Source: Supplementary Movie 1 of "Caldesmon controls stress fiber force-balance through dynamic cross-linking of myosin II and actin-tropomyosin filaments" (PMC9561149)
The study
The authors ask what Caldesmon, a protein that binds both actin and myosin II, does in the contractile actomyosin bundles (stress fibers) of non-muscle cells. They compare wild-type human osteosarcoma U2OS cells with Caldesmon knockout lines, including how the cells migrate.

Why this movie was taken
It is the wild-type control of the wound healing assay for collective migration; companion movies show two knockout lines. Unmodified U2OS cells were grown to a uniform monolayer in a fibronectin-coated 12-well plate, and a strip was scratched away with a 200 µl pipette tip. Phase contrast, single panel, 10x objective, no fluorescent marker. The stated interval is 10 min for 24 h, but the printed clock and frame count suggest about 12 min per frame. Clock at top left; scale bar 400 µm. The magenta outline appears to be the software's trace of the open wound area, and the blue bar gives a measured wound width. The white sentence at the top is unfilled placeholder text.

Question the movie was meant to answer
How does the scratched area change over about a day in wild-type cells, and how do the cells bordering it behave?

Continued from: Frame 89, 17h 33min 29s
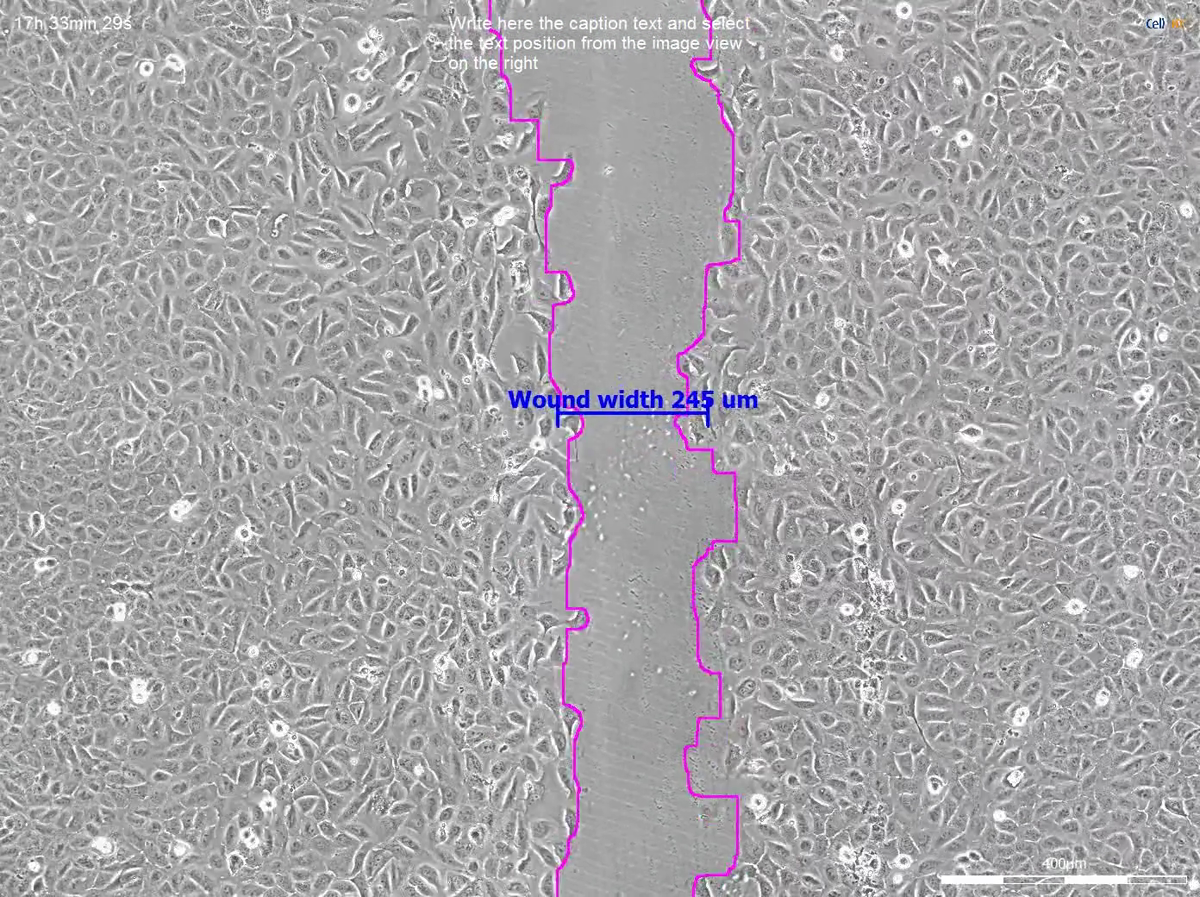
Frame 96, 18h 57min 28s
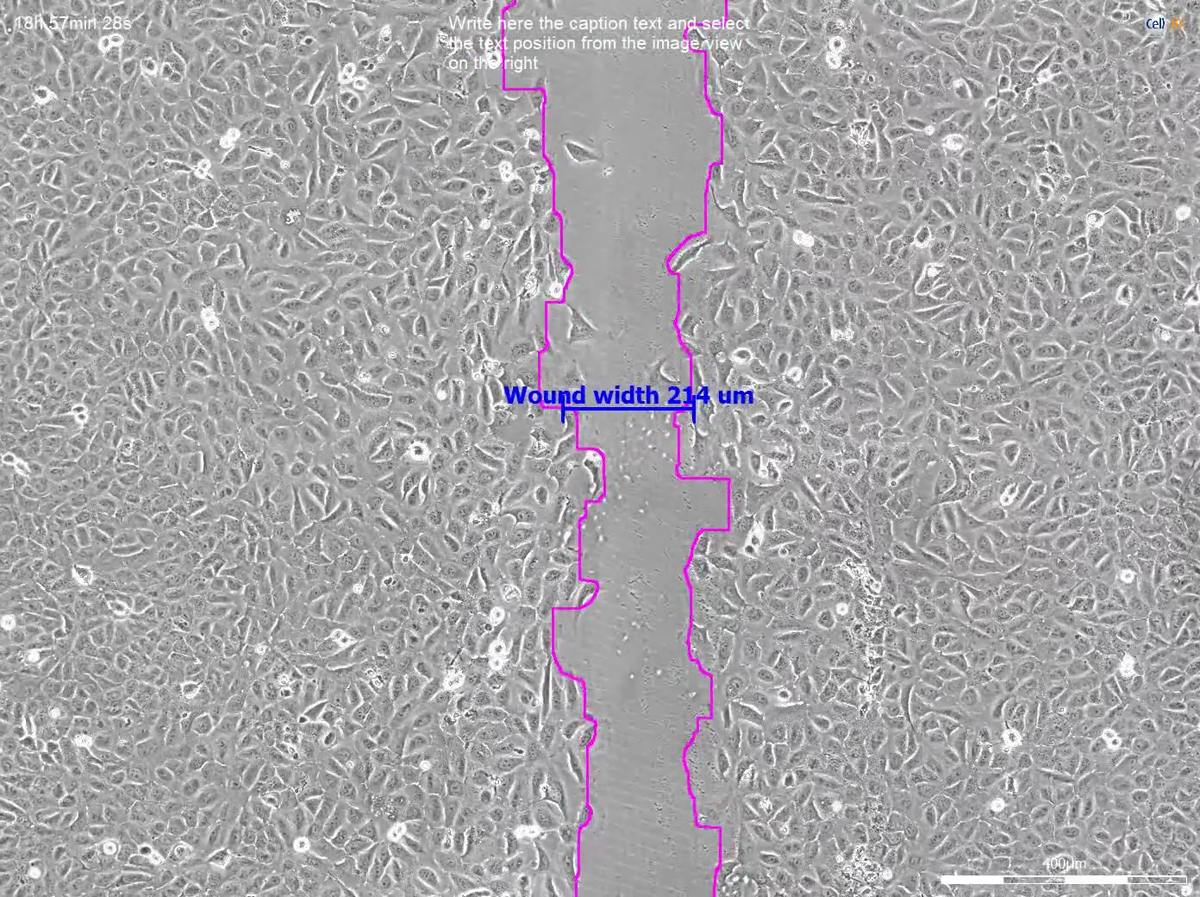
The wild-type sheets keep closing the gap at about the same slow pace, while cells at the left margin break away again. At the upper left, a border cell stands apart by about 17h 45min and ends up roughly 20–30 µm further forward, gaining most of that early. It probably moves as its rear lets go, then stalls, as the earlier spindle did. By 18h 57min a second, triangular cell also looks separate near the smooth pale area. That area now seems to open toward the gap, so a bare pocket looks likelier than the broad lamella I favoured.

Most left border cells gain about 10–25 µm, more in places; right ones gain about 0–25 µm. On the upper right, a triangular border cell becomes a narrow oblique spindle in the final 12 minutes. About 40 µm behind a lagging stretch of the right front, a cell rounds up by 18h 21min and becomes a doublet within 12 minutes without clear gapward drift.

The software's brief rise to 248 µm is not retreat, mainly outlying cells being dropped; the real gap is perhaps 240–265 µm.

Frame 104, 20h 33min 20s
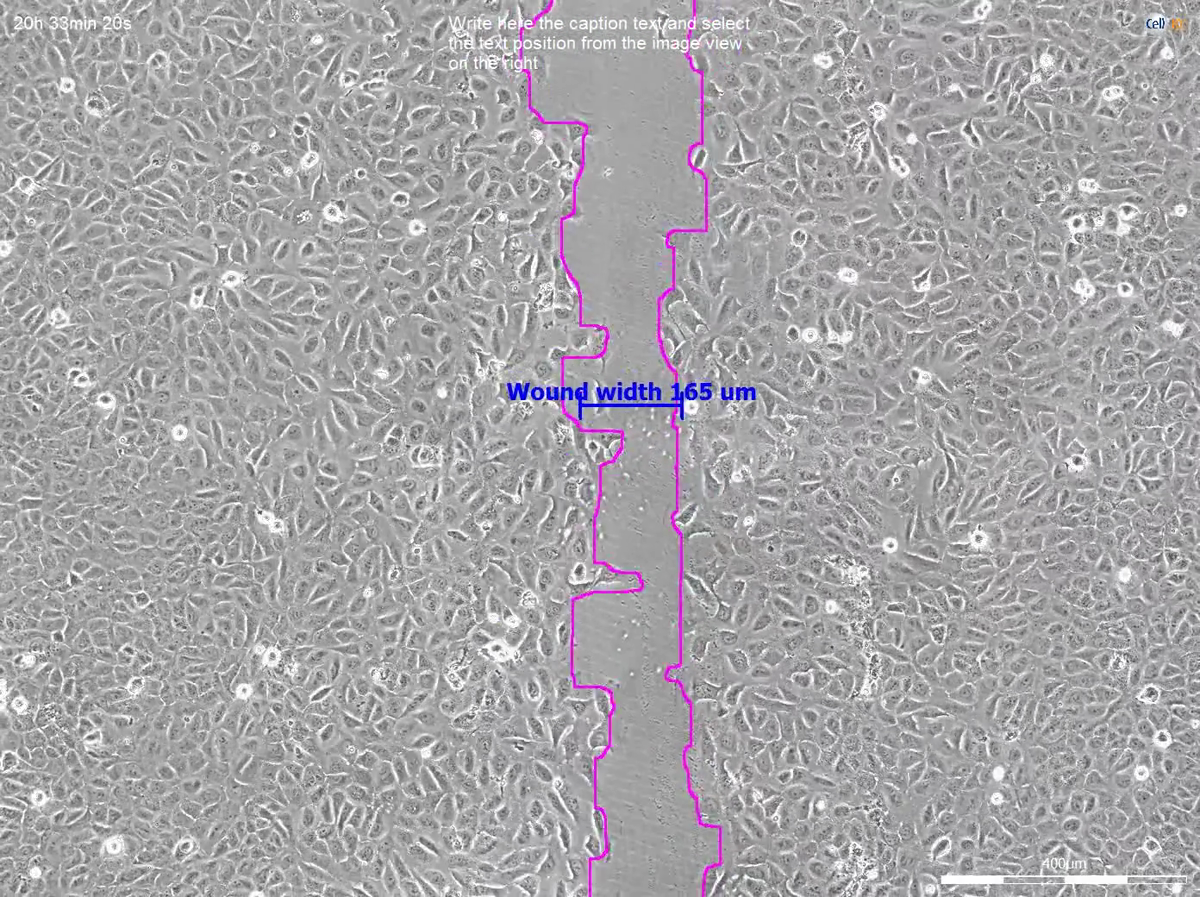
Wild-type border cells keep closing the gap by stretching, stalling and being caught by the sheet, and this cycle now appears on both sides. On the left, the upper detached cell stays nearly still until the margin reaches it by about 20h 21min. The triangular cell moves some 20–30 µm early, then stops; a thin process links it to the margin at about 19h 09min, so it was less separate than I thought. On the upper right, the oblique spindle stands apart by about 19h 33min, roughly 20–30 µm further forward, then gains nothing as neighbours draw level.

Lower on the left, a border cell extends its tip about 60 µm into the gap in the last 35 minutes while its rear stays in the sheet. Protrusion can thus far outpace sheet advance, so rear release and cell-body contraction may be slower steps.

The pale area persists as an open notch, again favouring bare substrate. Software width falls mostly after 19h 45min, partly because outliers and a right-hand notch become counted as covered. The real gap is perhaps 185–210 µm.

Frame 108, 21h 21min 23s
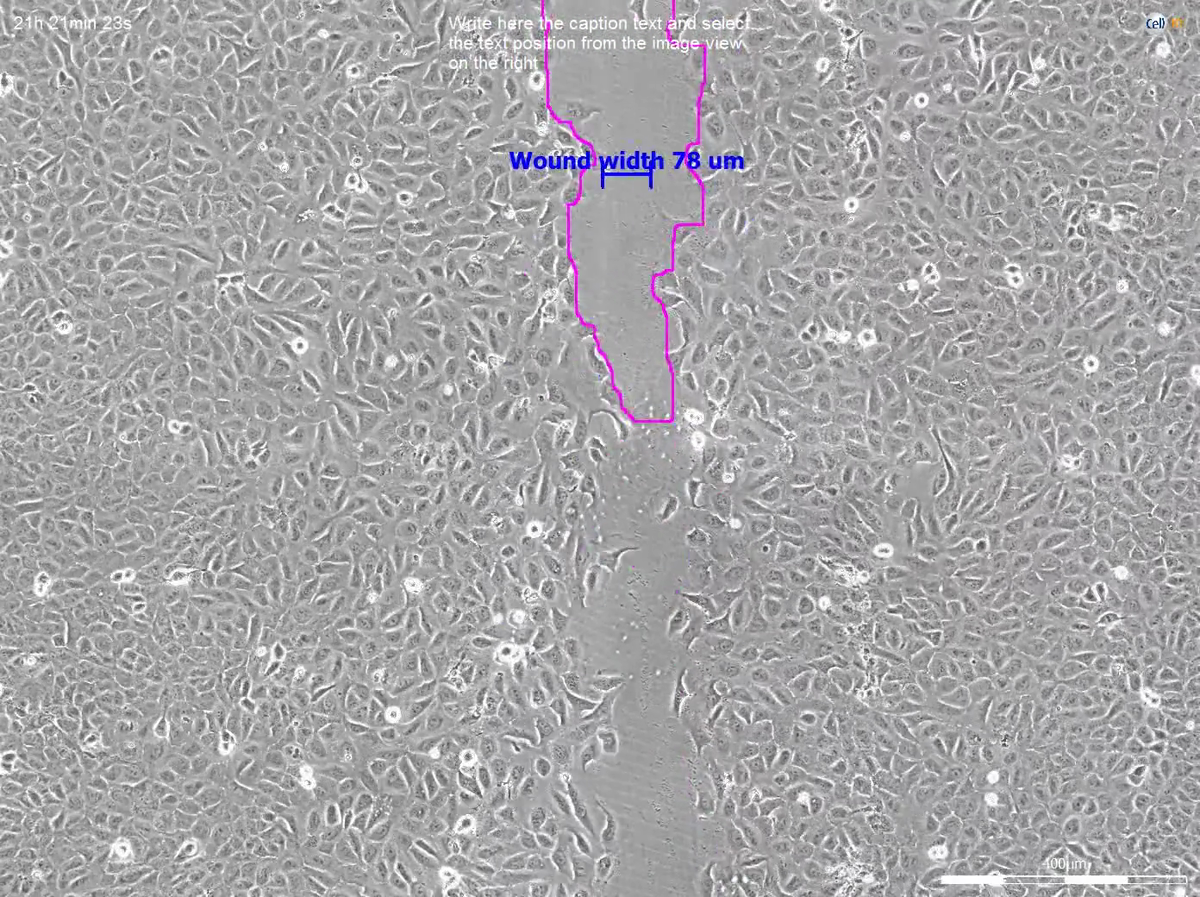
The two wild-type sheets keep closing the gap slowly and have not met: an open strip still runs between them below the wound's midpoint. Most border cells gain about 0–20 µm in 48 minutes, with more where outlying cells join the left front.

The lower-left cell that had extended a long tip now shows the second half of its crawling step. Its tip first draws back by perhaps 30 µm, then its rear moves about 40–50 µm forward by 20h 57min, leaving the tip with almost no net gain. This supports rear release and body contraction lagging behind protrusion. The cell, now compact and branched, looks separate, and drifts partly along the wound.

On the right, a rounded border cell becomes a doublet by about 21h 09min without moving gapward, again suggesting that dividing edge cells contribute little traction.

The software's fall to 78 µm is mostly false closure, since it drops the still-open lower strip; the real gap is perhaps 145–175 µm.

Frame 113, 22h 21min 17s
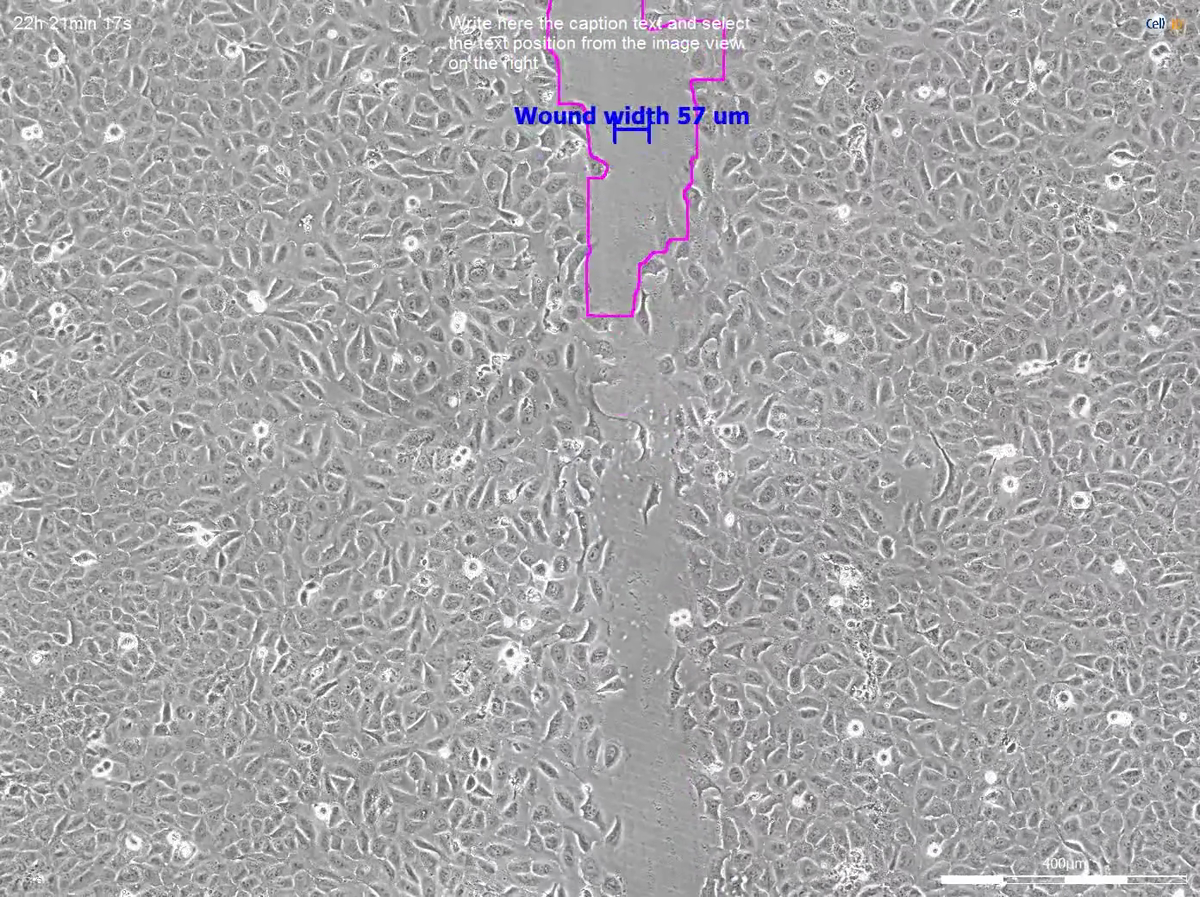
The two wild-type sheets keep closing the gap collectively but show no clear contact. Most border cells again gain about 0–20 µm in the hour, while one on the right above the midpoint crawls inward at a nearly even pace, about 50–60 µm. It stays near its neighbours and does not stall like the earlier outliers, so protrusion and rear release may be better matched here. A spindle-shaped cell below it, standing free in the strip, also moves roughly 25–30 µm away from the right margin, so isolation does not always stop a cell.

Near the midpoint, a left border cell crosses part of the strip body first: its nucleus-bearing body moves about 30 µm forward by 22h 09min, drawing out a long, thin, curved tail that still reaches back toward the left margin. A rear that detaches late would give this shape, the reverse of the tip-first step seen lower on the left. The body then turns along the wound. A pale band still separates it from the right side, where the earlier doublet appears to be flattening, though phase contrast may miss thin lamellae that already touch.

Lower on the right, a border cell rounds up within about 12 minutes and is a doublet by 22h 21min without advancing, again suggesting weak traction during division.

The software's 57 µm still omits the open lower strip; the real gap is perhaps 120–150 µm.

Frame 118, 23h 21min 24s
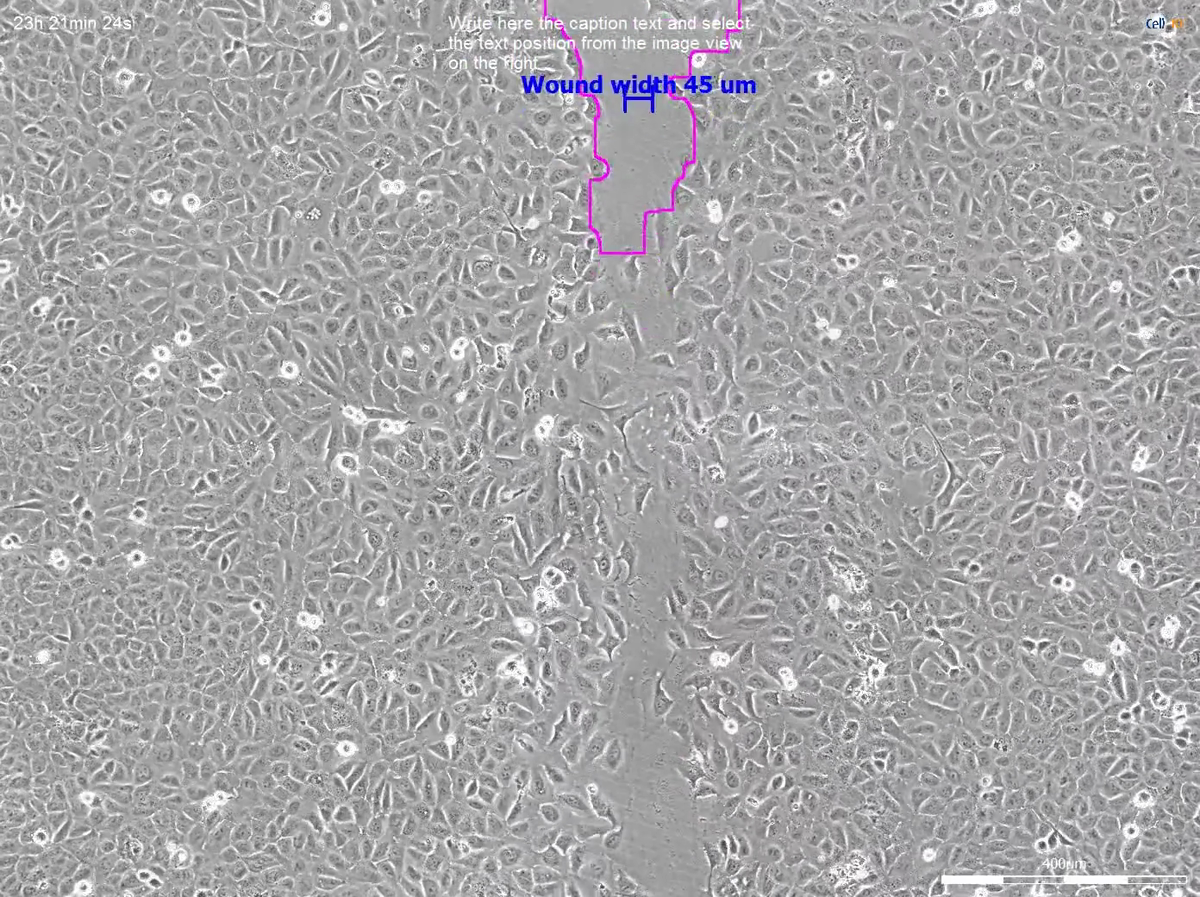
Wild-type border cells have nearly closed the gap around the wound's midpoint, mainly just above it, where very flat cells from both sides spread toward each other, while wider openings remain above and below. The left cell with the long tail does not gain by its early lead: from about 22h 33min its body falls back roughly 30–35 µm toward the left sheet and becomes compact and branched. Front adhesions that give way while the rear stays held would let it recoil like this, but adhesions are not visible. The curved line behind it stays in place as the cell moves, so part of it is probably the edge of a broad, flat cell. The branched cell's arms still end some 30–40 µm short of cells on the right, so contact there is not clear. Elsewhere most border cells gain only about 0–20 µm, least at the lower end.

Deep in the left sheet, more cells become round during the last 35 minutes. One about 500 µm from the margin becomes a doublet within 12 minutes and flattens without clear gapward drift; several others probably are entering mitosis. Proliferation therefore continues far from the fronts without visibly driving closure.

The software's 45 µm still omits the open lower strip; the real gap is perhaps 95–130 µm.

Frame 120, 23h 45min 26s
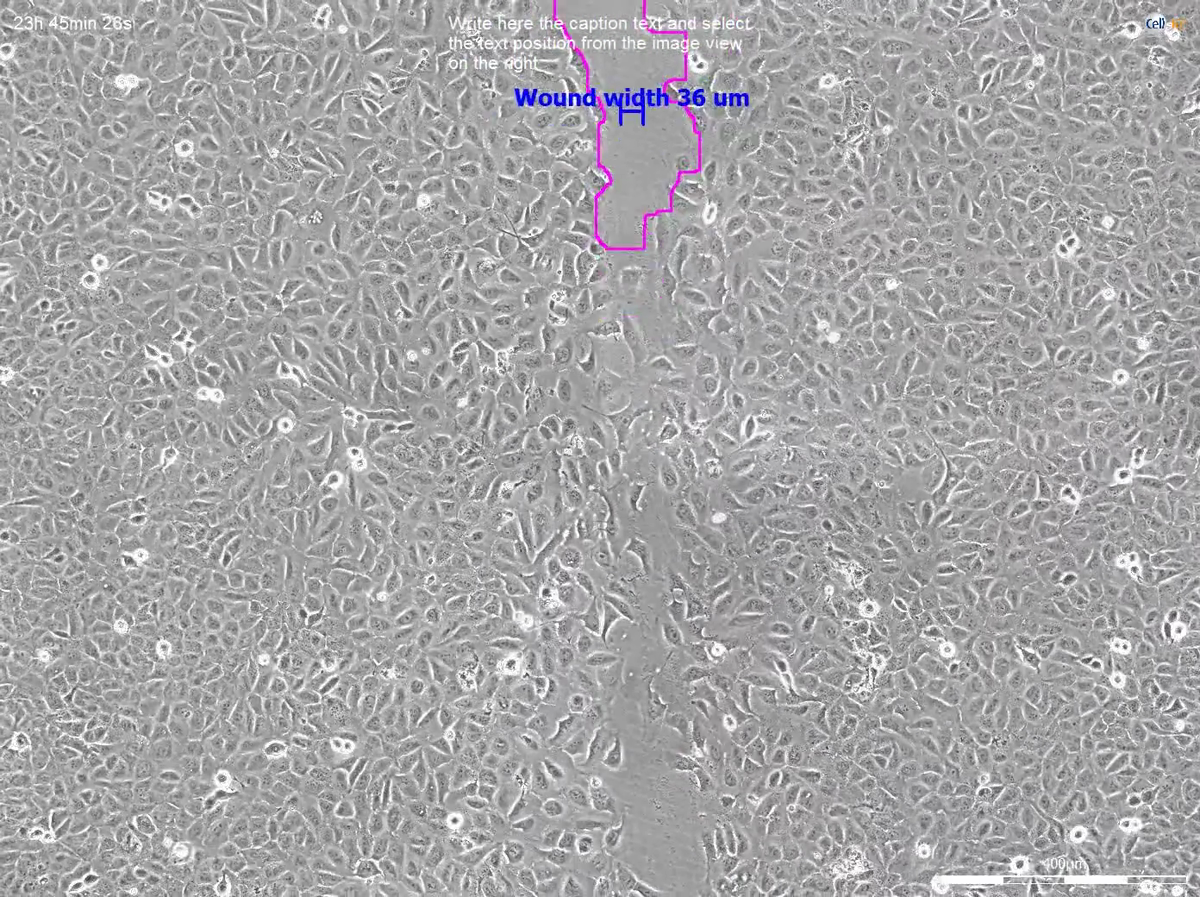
Wild-type cells bridge the strip more fully near the wound's midpoint, but openings above and below barely narrow in 24 minutes. The branched cell stays compact for about 12 minutes, then loses its dark, narrow-armed form. It probably flattens: spreading thins a cell and lowers its phase contrast. Just above it, broad, pale, rounded outlines suggest very flat cells covering much of the remaining space, so strong spreading as well as migration may fill the last stretch.

Divisions continue behind the left front. One rounded cell roughly 400 µm back becomes a doublet in the last 12 minutes without clear drift, while nearby bright pairs flatten and readhere.

The software's 45, 53 and 36 µm reflect how far down it traces the strip, not reopening and closure. Outside the bridged stretch the real gap is perhaps 90–125 µm, so these cells close nearly nine-tenths of about 880 µm in a day, quickest in the early hours, but not all of it.

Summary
Wild-type U2OS cells recolonise the scratch mainly by collective migration. Border cells advance into free space and followers occupy the space they leave, while deep divisions add cells without visibly moving the front. Movement starts without a clear lag. The real gap narrows from about 880 to 680 µm in four hours and to about 550 µm by 7h 21min, then at a nearly constant 25–30 µm per hour, to roughly 415 µm by 12h 21min, 235 µm by 18h 57min and 90–125 µm, outside a bridge, by 23h 45min. The left margin leads in the first four hours; later both gain similarly. Motion begins near the edge and spreads back through the sheets over several hours.

From about 11 hours, some border cells stretch ahead and separate, and most stall until the sheet reaches them. Some extend a tip first and bring the body forward later, as expected if actin-driven protrusion precedes rear release and myosin II contraction; one near the midpoint instead moves body first, trailing a long tail, then falls back. Flat cells bridge the strip near the midpoint after about 23 hours. Stress fibers, adhesions and Caldesmon are never visible, so their roles here rest on other work.

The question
Partly answered. The open area shrinks throughout the day, fastest early, but does not close completely: at 23h 45min, cells bridge the midpoint while strips remain open above and below. Border cells stay mostly connected, with few, usually temporary departures, seen at 12h 21min and 18h 57min.

The direction is clear; exact widths carry an error of perhaps 20–30 µm. The software counts rough substrate as cells at 0h and 7h 21min, then drops the open lower strip late, so its final 36 µm is far too small. In the companion field of one Caldesmon knockout line, where the trace fits the cells better, the width falls from 886 to 323 µm, so that field closes clearly less. One field per line, with different edge damage, cannot show what Caldesmon does; that needs replicates.

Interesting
1. Most detached cells stall until the sheet catches them. Crowded neighbours may keep protrusion directed toward free space. The pattern recurs but has exceptions: one spindle-shaped cell, free in the strip, advances about 50 µm in the last 2.4 h. Thin connections could be missed, and the cause is a guess. Tracking labelled cells in the sheet and alone, with a membrane marker, would test persistence. Reducing N-cadherin would test contacts; in Schwann cells it serves both adhesion and repulsion (PMC11052573).

2. Recruitment spreads backward. In the first hour, left-sheet cells within 100 µm of the edge drift about 20–25 µm per hour and those 200–300 µm back only about 3. By hours four to seven the latter reach about 15–17, and from about nine hours a rim some 300 µm deep moves almost together at 8–10 µm per hour. Backward waves of motion and coordination are known in other monolayers, including tumor cells (PMC4109844). I am fairly sure of the pattern, which also appears in the knockout field, but space-filling and contact-mediated pull both fit. Nuclear tracking with traction and monolayer stress microscopy could separate them.

3. The right sheet advances about half as far as the left over the first seven hours, mostly a deficit of the first four, then matches it. Scraped matrix, damaged cells or debris could delay it. The asymmetry is clear, its cause a guess. Barrier-made gaps with patterned fibronectin would test this.

